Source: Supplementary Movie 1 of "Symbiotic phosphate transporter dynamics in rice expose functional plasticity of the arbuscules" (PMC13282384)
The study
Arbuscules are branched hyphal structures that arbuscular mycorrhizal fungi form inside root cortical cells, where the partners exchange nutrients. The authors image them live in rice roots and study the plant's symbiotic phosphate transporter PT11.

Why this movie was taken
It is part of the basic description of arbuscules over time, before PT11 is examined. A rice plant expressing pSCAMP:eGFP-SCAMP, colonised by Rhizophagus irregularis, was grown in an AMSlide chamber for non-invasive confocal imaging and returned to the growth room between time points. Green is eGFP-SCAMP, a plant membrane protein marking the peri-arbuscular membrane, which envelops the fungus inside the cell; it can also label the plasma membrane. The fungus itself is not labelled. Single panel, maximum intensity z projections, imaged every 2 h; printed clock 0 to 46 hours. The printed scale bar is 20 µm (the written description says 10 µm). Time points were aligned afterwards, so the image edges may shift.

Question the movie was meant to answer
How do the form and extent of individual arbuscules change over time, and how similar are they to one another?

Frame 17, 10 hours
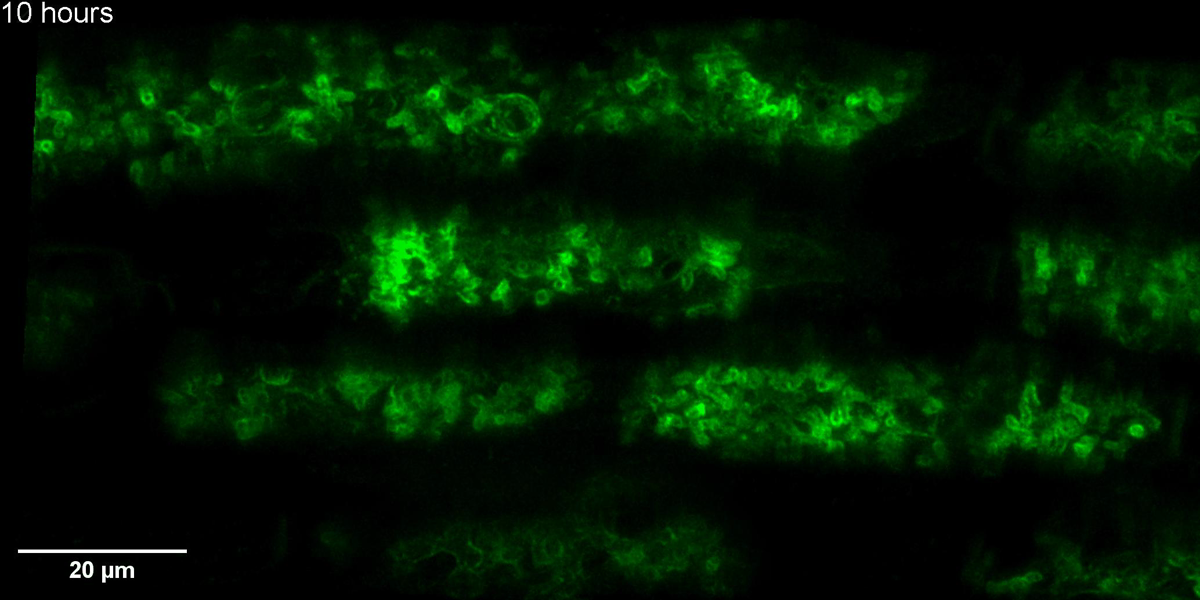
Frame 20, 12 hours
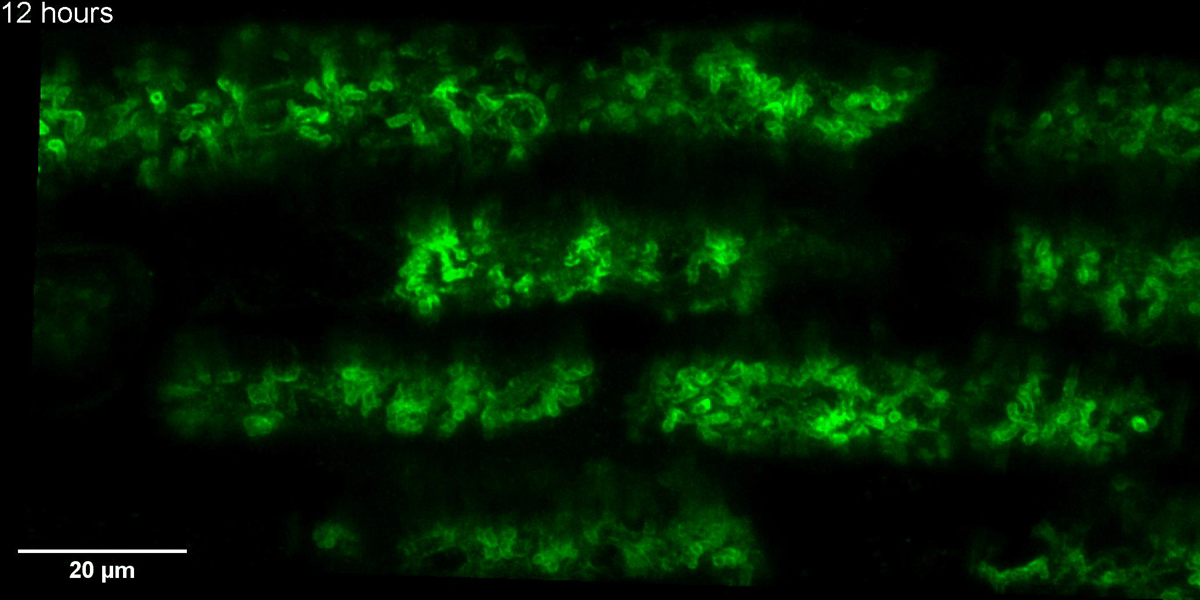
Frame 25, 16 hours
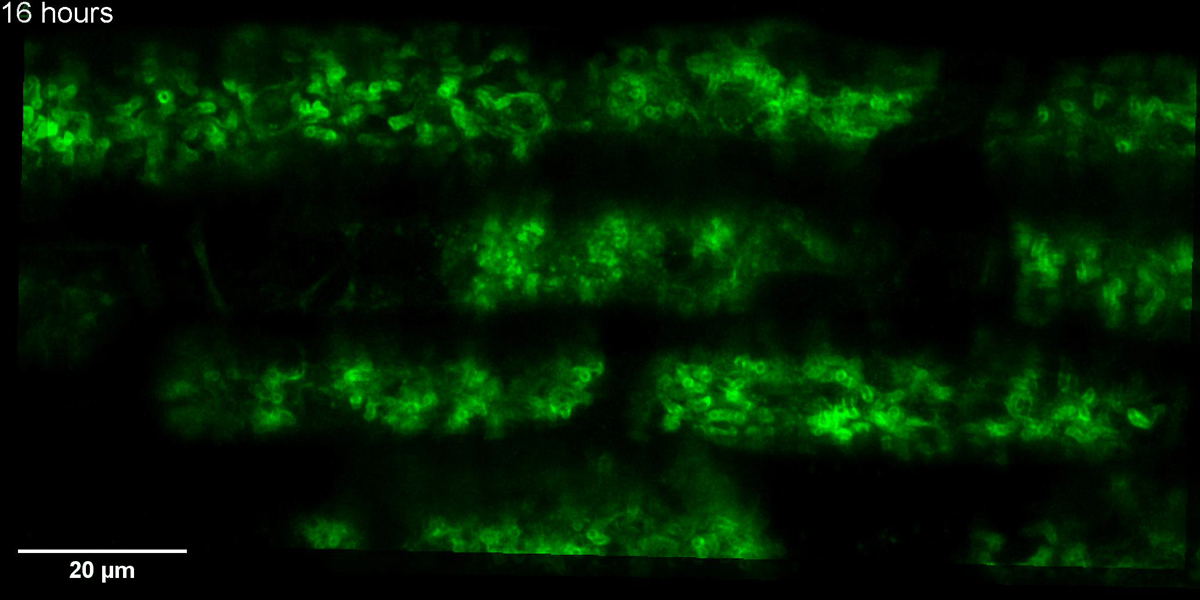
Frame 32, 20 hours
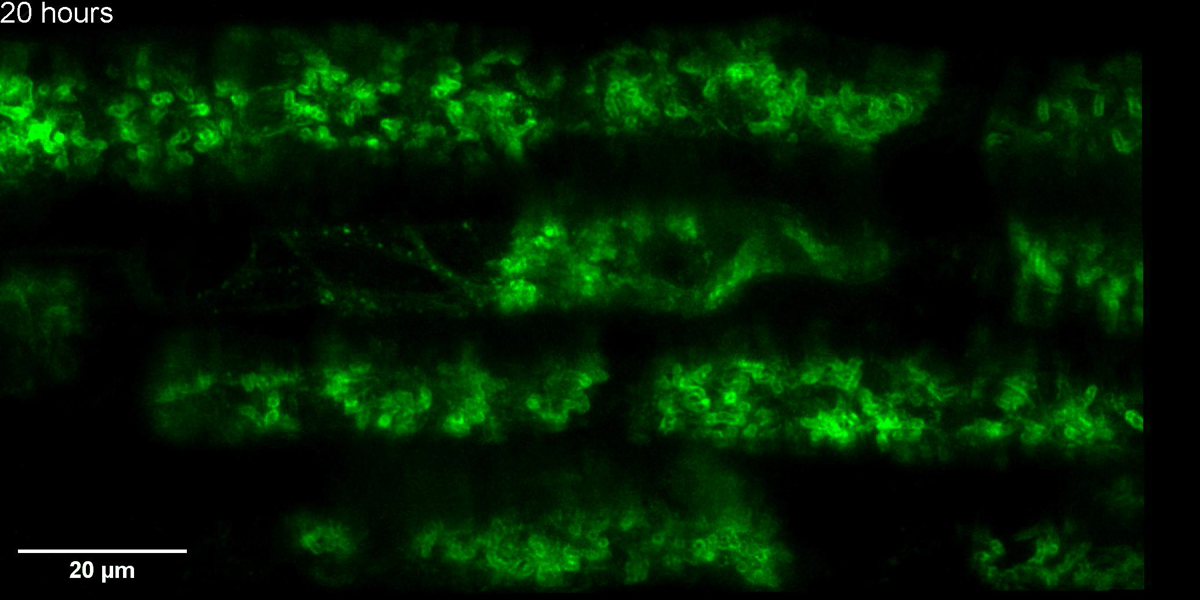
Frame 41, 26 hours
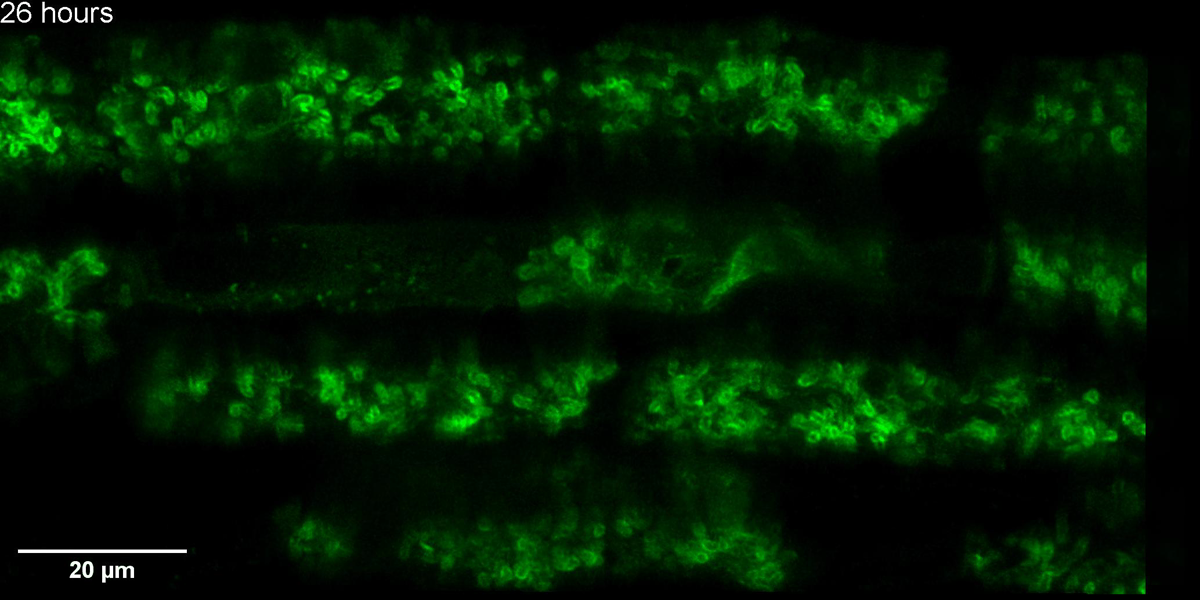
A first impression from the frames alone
Collapse starts at one end of the arbuscule and moves as a decelerating front, while the other end and a trunk-like band stay in place. Frames show the near end withdrawing about 4.5 µm, then 3.5 µm, then 3-4 µm, then 2-3 µm over successive intervals from 12 to 26 h, while the opposite end and the neighbouring cells keep position. The edge stays steep across the full width of the cell. A uniform loss of membrane or a change in expression would dim the arbuscule everywhere. The pattern suggests that the branches farthest from the supplying hypha go first, or that a host degradation zone advances (inference). The far arbuscule of the same row later withdraws at a comparable rate, roughly 11 µm in 6 h.

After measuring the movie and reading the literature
Collapsing arbuscules shrink inward as their edge retreats
In four of six collapsing fungal trees tested inside rice root cells, the branch mass behind the retreating edge was itself drawn inward and packed together, so the moving edge is at least partly shrinkage and not only branches being removed one after another; what drives it was not tested.

An arbuscule is a fungal tree wrapped in plant membrane. The first reader saw one collapse from one end as a slowing front, and suggested that far branches die first or that a host digestion zone advances. The front is real. The cause cannot be tested here: the fungus and nucleus are unlabelled and only projections exist.

The middle-row arbuscule was measured after aligning on stable neighbours and keeping the 24 real time points. Its left edge moves 17.9 µm between 10 and 26 h, speeding up and then slowing. The other end shifts under 3 µm, and neighbouring patches barely move. The next arbuscule in the row retreats in the same direction at 26-38 h.

What does the material behind the edge do? A simple digestion wave should leave it still until the wave arrives. Instead, between 12 and 14 h, branch texture slides inward by 30-38 pixels near the edge, falling to about zero near the middle: contraction of about 13% in two hours. Patches about 20 µm ahead already move. However, two hours earlier that same region was still, so motion spreads inward, and a travelling trigger for contraction is not excluded. About 42% of signal is also lost, so removal coexists.

Graded inward motion appears in four of six collapsing arbuscules tested: three in Movie 1 and one in Movie 5, some with noisy intervals. Movie 2 is suggestive and one cell is unreadable. Edge retreat repeats by kymograph in three of five other movies. Retreat from one end only does not hold as a rule: of five arbuscules with both ends visible, two retreat from one end and three from both. In Movie 2, the only cell with a clearly seen trunk, far branches and those beside the trunk gather on the trunk's far part. A probable nucleus near the still point in Movie 1 means the anchor is open.

The PT11 channel does not settle it. Three of six arbuscules lose PT11 across most of the cell within four hours; three do not, and the loss did not come before the retreat. I do not claim a cell-wide switch.

The paper already defines early collapse as branches 'retracted from the cell boundary' and marks this cell as collapsed from 18 h in Fig. S2. What remains new is the rate, the slowing and the inward motion. The AMSlide passages report none of these. Fig. S9 and Figs 2-7 were not opened, and older key papers were not readable.

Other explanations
(a) Advancing host degradation or distal-first death: in its simple form it predicts a still interior ahead of the edge, contradicted at 12-14 h in Movie 1 middle. A travelling trigger, with contraction behind or near it, is not excluded because motion at 10-12 h reached only about 510 px. Simple form about 12%; some travelling trigger about 25%, compatible with contraction.
(b) Anchor at the nucleus and not the trunk: a ringed dark hole (probable nucleus, about 666 px) lies near the still zone (630-670 px). Untested, open.
(c) Drift, focus, bleaching: neighbours stay still and bright. Under 3% for the edge; intensities less safe.
(d) Branches left at another depth: about 5%; maximum projections show only strands, spots and membrane in the vacated space.
(e) Uniform loss of marker: rejected by edge and patch motion.

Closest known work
Nearest: PMC13282384 (opened, source): retraction from the cell boundary as a stage definition, drawn and annotated for this cell. Left as new: rate, slowing and inward patch motion. PMC11808451 (opened, passages; AMSlide): same reporter and chamber, collapse as clumped material with mobile strands and punctae; no retraction direction or rate in passages read. PMC8488203 (opened, passages): collapsed branches in fixed sections. PMC6224560 (opened, passages): ARK1 on membrane of collapsing branches; no motion. PMC5784984 (not opened, abstract): late arbuscule restructuring. Kobae and Hata, Kobae and Fujiwara, and Alexander et al. are cited but were not readable here and may describe the order of collapse.

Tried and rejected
Drift: rejected by control patches. Blended frames as independent data: rejected. Constant speed: rejected in one cell. 'One end goes first' as a rule: 2 of 5 arbuscules with both ends visible. Cell-wide PT11 loss within 4 h: present across most of the cell in 3 of 6 (Movie 2 main: mostly 0.31-0.60 of its former value, lower at the vacated end; Movie 2 left: 0.14-0.31; Movie 5 top-right: 0.41-0.54 at 25-60 µm). Exceptions within Movie 5 top-right: 0.70-1.13 at 6-21 µm, 0.83 at 65 µm. Absent in 3: Movie 5 lower-left declines over 24-52 h; Movie 6 left and upper-right keep red in vacated space (autofluorescence or stable mRFP). It also did not precede retreat: in Movie 5 the edges were already moving, and in Movie 2 both happened in the same 4 h. So PT11 does not show a switch ahead of the front. Nucleus as anchor: untestable. Automatic edges after 26 h in Movie 1 and for Movie 2's left end and after 36 h are unreliable.

